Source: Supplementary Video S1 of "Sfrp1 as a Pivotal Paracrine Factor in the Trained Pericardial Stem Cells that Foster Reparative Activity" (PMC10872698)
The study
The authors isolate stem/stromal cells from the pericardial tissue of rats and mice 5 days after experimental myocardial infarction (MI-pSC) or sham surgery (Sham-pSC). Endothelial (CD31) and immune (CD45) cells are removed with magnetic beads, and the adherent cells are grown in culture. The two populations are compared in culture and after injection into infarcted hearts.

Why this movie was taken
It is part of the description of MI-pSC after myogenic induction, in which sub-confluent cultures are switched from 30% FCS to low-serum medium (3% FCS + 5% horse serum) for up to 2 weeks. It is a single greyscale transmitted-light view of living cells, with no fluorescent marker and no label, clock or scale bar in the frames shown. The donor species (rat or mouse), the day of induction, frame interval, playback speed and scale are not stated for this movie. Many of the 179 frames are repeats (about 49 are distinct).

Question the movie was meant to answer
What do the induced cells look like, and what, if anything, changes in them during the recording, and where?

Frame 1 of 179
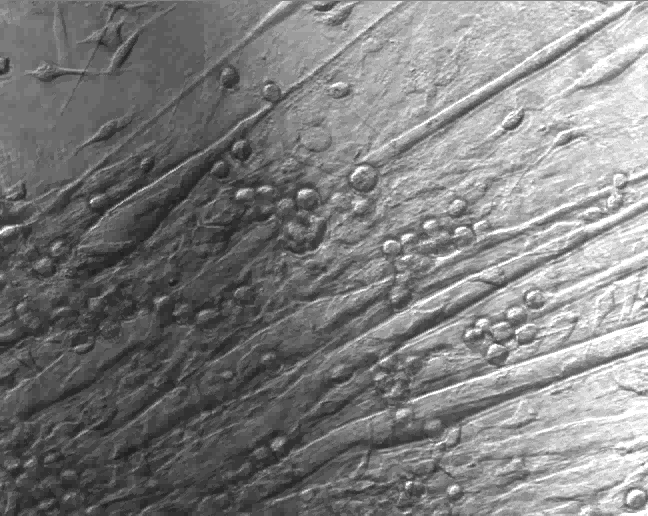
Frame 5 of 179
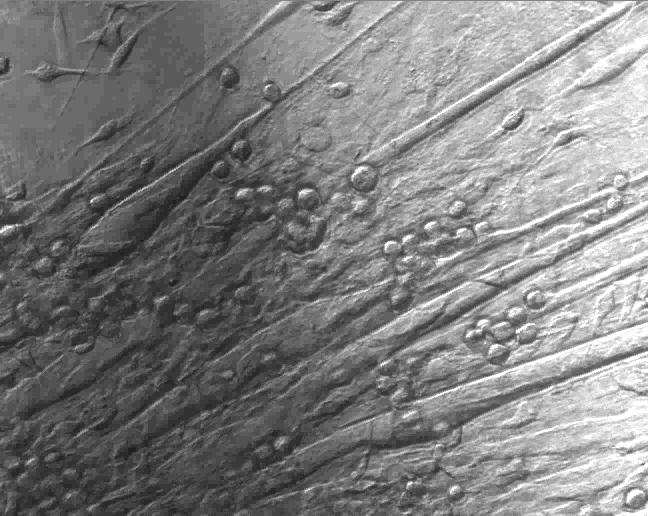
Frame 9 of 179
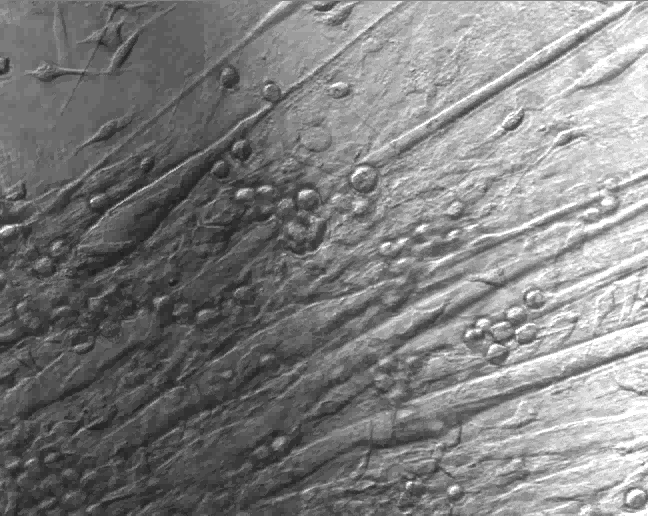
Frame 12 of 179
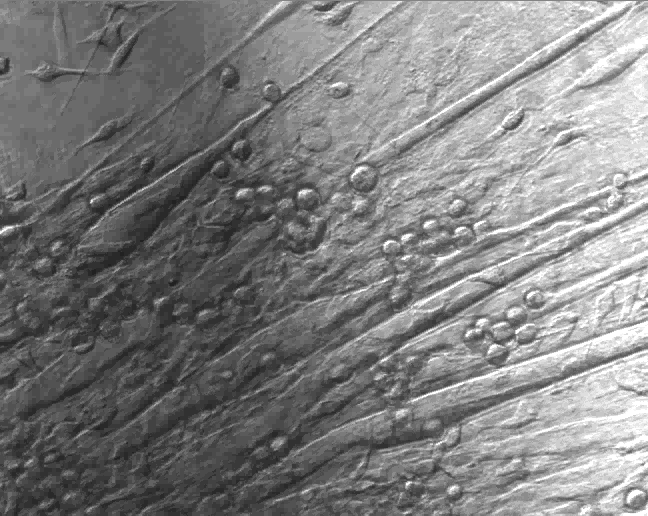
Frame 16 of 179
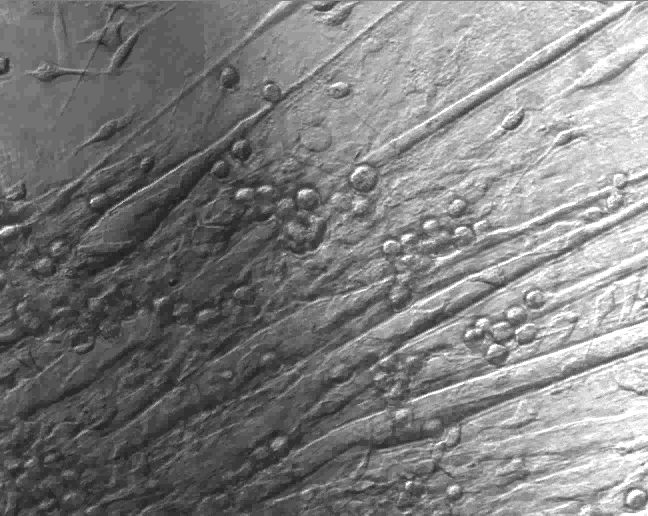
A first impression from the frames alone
Spontaneously twitching, myotube-like cells arise in a pericardial stromal culture. The frames show long smooth cylinders that repeatedly shorten or bunch and recover elastically. Serum reduction with horse serum is an established trigger of skeletal myoblast fusion. Their presence in a stromal preparation raises a question of origin: a true myogenic capacity of pericardial cells, a rare progenitor, or skeletal muscle progenitors carried over from chest wall or diaphragm at dissection. Lineage cannot be read from form or twitching.

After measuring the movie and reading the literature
Twitching muscle-like tubes in cultured heart-sac cells
Long tube-shaped cells grown from the heart sac of animals after a heart attack really do twitch on their own, as the authors say; in this one view two neighbouring groups twitch on separate rhythms, and neither the movie nor the paper settles whether they are heart-type or skeletal-type muscle or where they came from.

What cannot be tested comes first. The movie has no stain, clock, scale, lineage label or sham counterpart. It shows one field. It can show that cells twitch and in what pattern; it cannot show what muscle they are or where they came from.

They do twitch. Long smooth cylinders among small round cells move and recover elastically, while nearby round cells stay within about 1.4 pixels and most images between events show no displaced blocks. Shake, focus and a looped clip are excluded. Only 49 images are distinct and most twitches fill one of them, so some may be missed.

There are two rhythms in this field. A lower/middle group twitches 11 times, fairly regularly (CV 0.11). The upper tube twitches 11 times, less regularly (CV 0.32). Eight events belong only to the first, eight only to the second, and three coincide, as chance predicts (2.4). The same test finds 11 of 11 matches between parts of the first group, so it can detect coupling. Against full independence of tubes, each group is synchronous within itself, and a distant lower-left patch follows the upper tube at 11 of 11 events. Long cells, electrical coupling and passive pulling are not separable.

Cell type is inferred from the paper. The authors report spontaneous beating and cite this video, and call the Tnnt2-positive cells cardiomyocyte-like. Their own Figure 3 shows MyoD, Myogenin, Myf5 and Tnnt3 raised, with skeletal-fibre and myotube terms, in cells sampled at 3-5 days of culture, probably before serum was lowered. Tnnt2 also appears in regenerating skeletal muscle. I therefore favour a mainly skeletal programme (0.6). Against this, GATA4, Nkx2.5 and Tbx18 rise too, and a closely matching study reports acetylcholine and HCN-blocker effects. The two rhythms help little: skeletal myotubes can be coupled and heart cells uncoupled.

Origin is open. Only endothelial and immune cells were removed, and no Pax7 or skeletal-myosin antibody is listed. But operated shams make few Tnnt2 cells, the related study sees Tnnt2 cells in the pericardial layer in vivo, and pericardial fluid raises MyoD in sham cells. Carry-over is possible (about 0.4), not shown.

The finding is ordinary. The source reports it; PMC11004306 reports the same beating and both gene sets; beating myotube-like cells, at first independent, are known from adipose stroma. Only the two-rhythm measurement remains, from a single field.

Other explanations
1) Cardiac commitment of pericardial cells (authors). For: Tnnt2, GATA4, Nkx2.5, Tbx18; ACh/HCN-blocker response; Tnnt2+ cells seen in the pericardial layer in vivo after MI, none in sham. Against: strong MyoD/Myog/Myf5/Tnnt3; Tnnt2 not decisive; reported 20 Hz firing and minor isoproterenol effect are unusual for heart cells (my judgement). 0.18. 
2) Mixed or bipotent cardiac/skeletal progenitors. For: both gene sets, proposed in the sister paper. Against: bulk RNA cannot distinguish a mixture from bipotent cells. 0.2. 
3) Carried-over skeletal progenitors (question of origin, compatible with the skeletal reading). For: skeletal programme; only CD31/CD45 depletion. Against: sham animals were operated too but give few Tnnt2 cells; Tnnt2+ cells in the pericardial layer in vivo; pericardial fluid raises MyoD in sham cells, though it could equally stimulate rare carried-over myoblasts. No direct test exists. 
4) Shake, focus change or looped clip: excluded by still neighbours and non-repeating images. Some moving tubes may be passively dragged; the number of contracting cells is unknown. 
5) Smooth-muscle or myofibroblast contraction: 0.02; brief repeated twitches argue against, but frame interval is unknown. 
6) One hidden common pacemaker seen through sparse sampling: the 11/11 controls argue against it, but missed brief U2 beats cannot be excluded.

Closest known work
Nearest: PMC11004306 (opened, passages). Closely matching protocol and MI-pSC/Sham-pSC, spontaneous rhythmic contraction on video, MyoD as driver, cardiac plus skeletal genes, bipotent progenitor proposed. Differs: concludes cardiac commitment; I found no carry-over or Pax7 test and no motion analysis. 
PMC10872698 (source, opened): reports the beating. 
PMC7810870 (opened): beating adipose stromal cells, mixed cardiac/skeletal transcriptome, MyoD1 in 81% of cTnT+ cells at day 14; different tissue. 
PMC5290532 (opened): rat adipose stromal cells form beating multinuclear myotube-like cells among round cells, beating first independently and later together; skeletal phenotype said to need inspection. So independent beating is itself known in a related system. 
PMC5095645 (opened): rat skeletal myotubes contract spontaneously and are often coupled. 
PMC6776629 (opened): TNNT2/cTnT in embryonic and regenerating skeletal muscle. 
PMC4139604 (opened): pericardial adipose stromal cells; word search gave no beating account. 
Left as new: only the two-rhythm measurement in this one pericardial field.

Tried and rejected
Optical flow gave no output; replaced by block matching. Shake, focus drift, loop: rejected. 'Every tube has its own rhythm' rejected: U1 parts 11/11 together, remote lower-left patch follows U2 11/11. Threshold artefact in the two-rhythm result: rejected at five thresholds. Measurements against my reading: three coincident events (57, 76, 143), weak U2 events at 76 and 95, non-monotonic shortening profile, failed bead track at frame 151. Not runnable: staining, lineage, sham movie, Hz, cell size. Searches for proven satellite-cell carry-over in pericardial or adipose stromal cultures found none (open titles and abstracts only).

